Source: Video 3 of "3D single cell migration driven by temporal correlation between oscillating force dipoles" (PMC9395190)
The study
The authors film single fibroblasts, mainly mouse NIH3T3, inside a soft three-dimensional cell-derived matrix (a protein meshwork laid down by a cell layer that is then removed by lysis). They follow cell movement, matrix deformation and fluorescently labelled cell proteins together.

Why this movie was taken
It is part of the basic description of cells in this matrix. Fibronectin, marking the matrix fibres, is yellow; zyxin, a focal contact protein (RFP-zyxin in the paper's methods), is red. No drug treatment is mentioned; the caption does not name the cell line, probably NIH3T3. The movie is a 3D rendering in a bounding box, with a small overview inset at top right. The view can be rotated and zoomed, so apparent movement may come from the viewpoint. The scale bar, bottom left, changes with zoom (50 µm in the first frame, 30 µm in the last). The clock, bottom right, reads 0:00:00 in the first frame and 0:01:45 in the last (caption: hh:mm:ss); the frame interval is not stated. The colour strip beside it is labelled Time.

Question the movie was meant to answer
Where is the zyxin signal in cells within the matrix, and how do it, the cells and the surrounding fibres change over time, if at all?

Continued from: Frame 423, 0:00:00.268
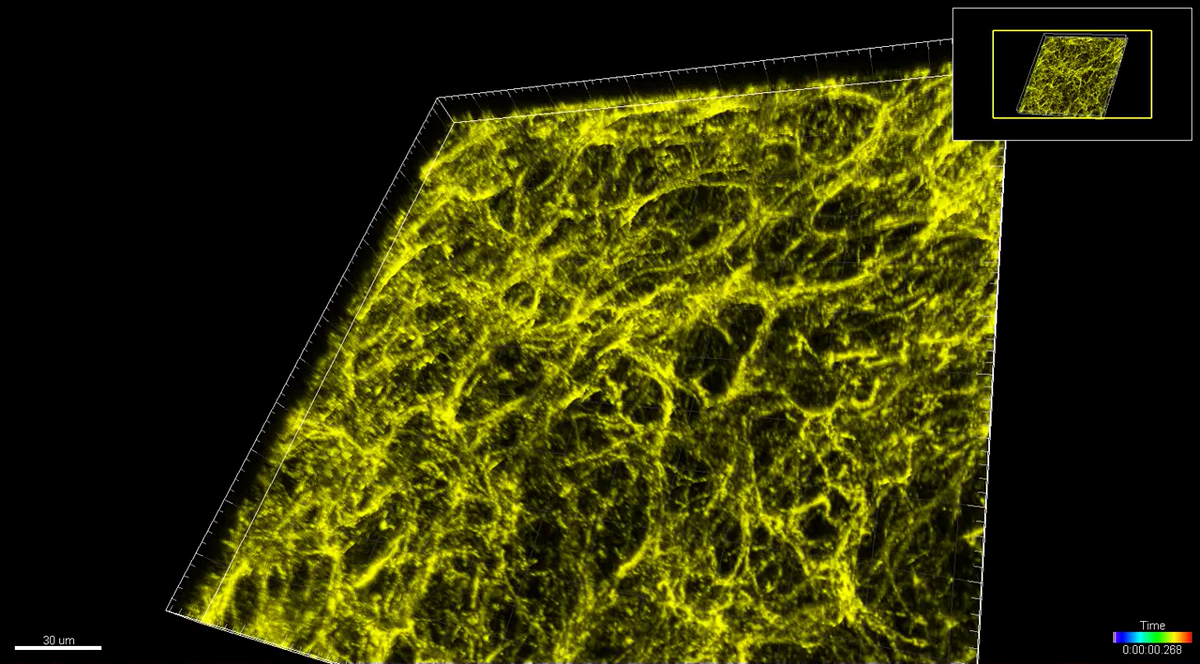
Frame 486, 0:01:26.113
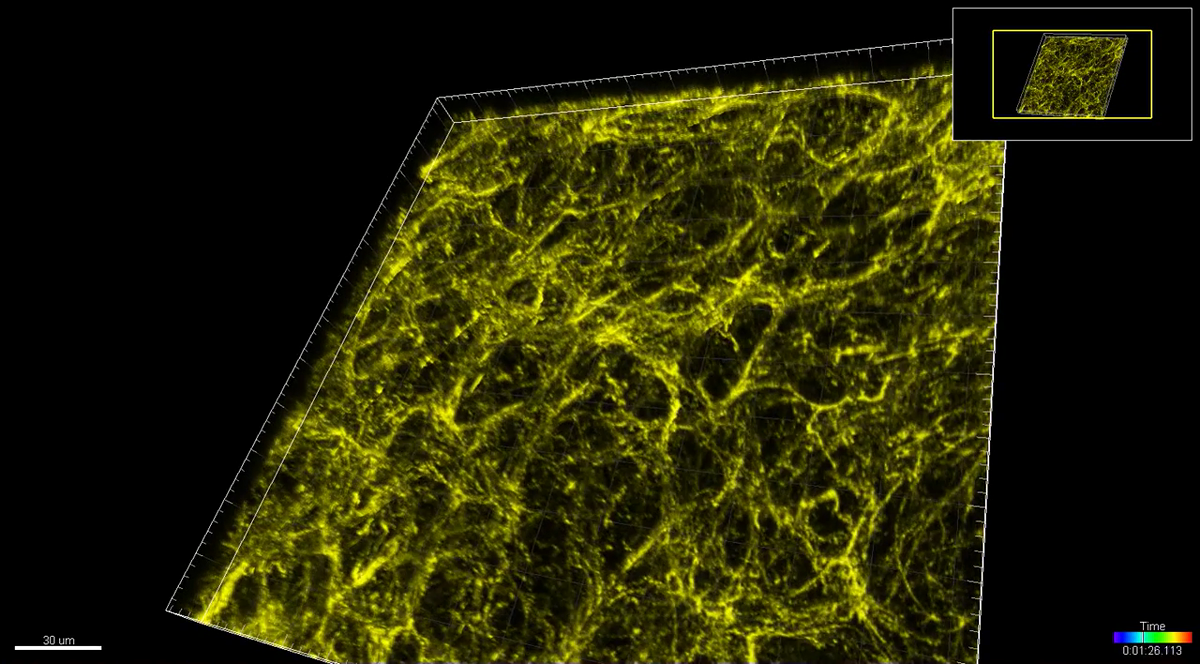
The fibronectin meshwork moves as the hidden cells migrate, so this cannot be an overlay of zyxin. Between about 0:15 and 0:25 fibres beside the central cell's retreating rear gather into a dense knot that then stays. As that cell's prong crosses the rounded gap, the gap shortens: its base is drawn about 3 µm toward the tract, most at 0:50 to 0:55, when the prong's tip in the zyxin view reaches the far rim and base. By about 1:10 to 1:20 the base has returned, and the fine strand along which the prong advanced is left kinked, as though slackened. This fits contacts pulling nearby fibres inward, then relaxing as the front moves past, though the cell body could also push them.

The deformation is not only local. By about 1:05 the meshwork toward the edge cell has shifted roughly 4 to 6 µm toward that border, against 1 to 2 µm on the opposite side, which probably reflects a longer-range pull. Small jumps of the whole field suggest some stage movement as well.

Fibronectin dims across the field, probably from bleaching, and more so near the edge cell, where the bundles thin but stay dense.

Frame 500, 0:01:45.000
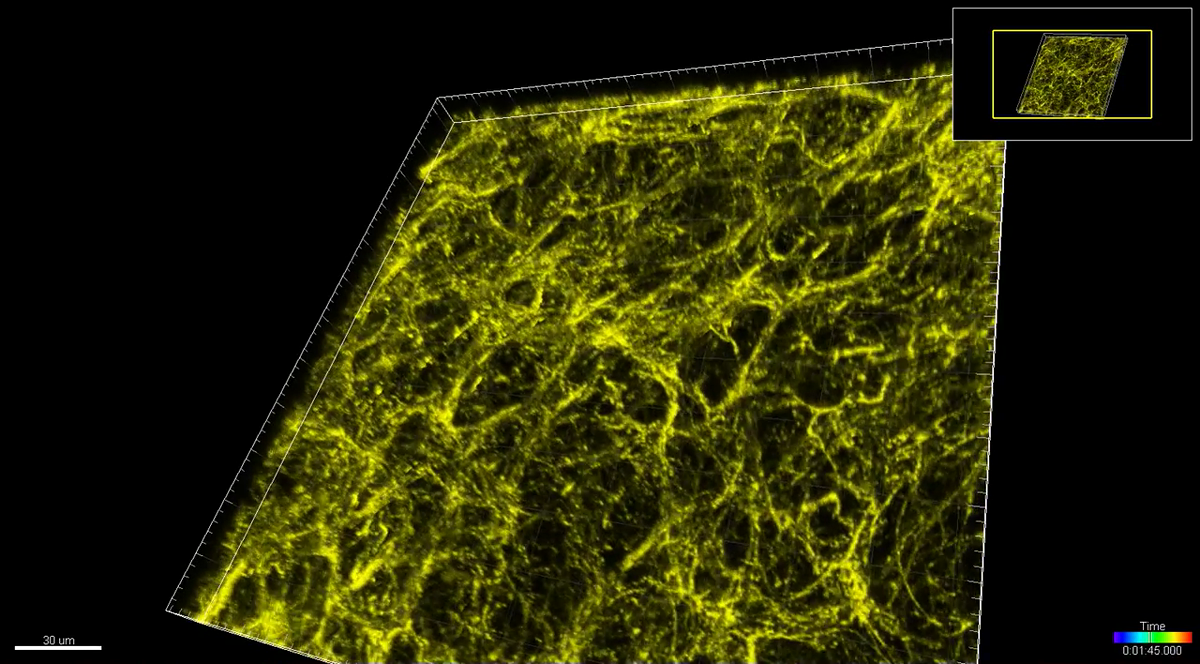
The matrix around the central cell's turning point is settling rather than deforming further, which supports the idea that the pull on the gap was transient. With zyxin still hidden, the rounded gap keeps its recovered length, its stout rim lies much as it did at the start, and the kinked strand still hangs along one side without springing straight.

The dense knot in the tract does not relax. In the zyxin view the cell's rear is by now about 15 µm past it, and the knot was still visible at 3:47 earlier, so continued grip by this cell is an unlikely reason. Some fibres have probably been lastingly rearranged, while those around the gap recoiled elastically. Fibres near the edge cell also keep most of their shift toward the border, so that side may remain under pull or have been remodelled.

Elsewhere the strand running from the gap's base loses continuity. Fibronectin brightens again by 1:45, so fluctuating signal or display, not bleaching alone, probably contributed to the earlier dimming.

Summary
Fibroblasts grip a shallow fibronectin meshwork, about 10 µm thick edge-on, through probable focal contacts marked by zyxin clusters, and crawl by making contacts ahead while releasing others. At 0:00, rotation places the central cell on or near a fibre tract and the edge cell among dense fibres, with both partly standing out from the same face. Hiding fibronectin (0:01) shows the central cell as one elongated body with a clustered broad end and a forked end.

The central cell's rear draws in from the first seconds, about 15 µm by 0:27, while one prong grows along a fine strand into a neighbouring gap. Its rival extends until about 0:22, then shrinks, and the cell turns around a nearly fixed bend. By 3:20 its body is a compact oval in the gap. The edge cell extends opposing arms until about 0:46, then loses the inward one and mostly leaves the volume. With cells hidden, fibres gather into a lasting knot beside the retreating rear by 0:25, and the gap shortens about 3 µm by 0:50–0:55 and recovers by about 1:20. Such speed is implausible for fibroblasts, so the clock's seconds may stand for minutes. Rewinds replay the same events.

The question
Largely answered. Zyxin lies in clusters and streaks, densest at cell ends, arms and protrusion tips, with diffuse signal between; the zyxin-only views (0:01 to 1:44) show this best. It redistributes as cells move: clusters appear in the winning protrusion and leave the rear, while some hold position as the tip advances. Rotations at 0:00 support closeness to fibres, not proven attachment. Fibronectin-only views (0:00–1:45) show fibres pulled in near the turning cell, partly relaxing, and a broader shift of 4–6 µm toward the edge cell's border, larger than on the far side. Traction is the likeliest cause, but it was not measured, and small whole-field jumps suggest some stage movement. Individual contacts are barely resolved, fading signal limits turnover estimates, and only two cells are followed for long.

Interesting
1. The central cell turns around a nearly fixed, zyxin-marked bend while two prongs compete, and the winner follows a fine strand already hanging into the gap. A retained anchorage may act as a pivot, with a fibre choosing the winner. The geometry is fairly certain, the mechanism a guess. Laser-cutting the strand or the fibres at the bend would test it.

2. The same cell leaves two kinds of deformation. The gap is pulled most as the prong's tip reaches its far side, then recovers, while the knot beside the old rear persists to 3:47, long after the cell has gone. The matrix may be elastic under a passing front but lastingly bundled at a retracting rear, leaving tracks for later cells. Confidence is moderate. Removing cells or inhibiting myosin, then filming longer, would separate plastic from elastic change.

3. Both cells' zyxin stands out from one matrix face, by roughly 7 µm for the edge cell and a few for the central cell, with streaks among the fibres. They may be migrating half-embedded, using adhesion differently on each side. Confidence is low, given depth blur and the cut border. A membrane label, an integrin marker and higher depth resolution would test this.

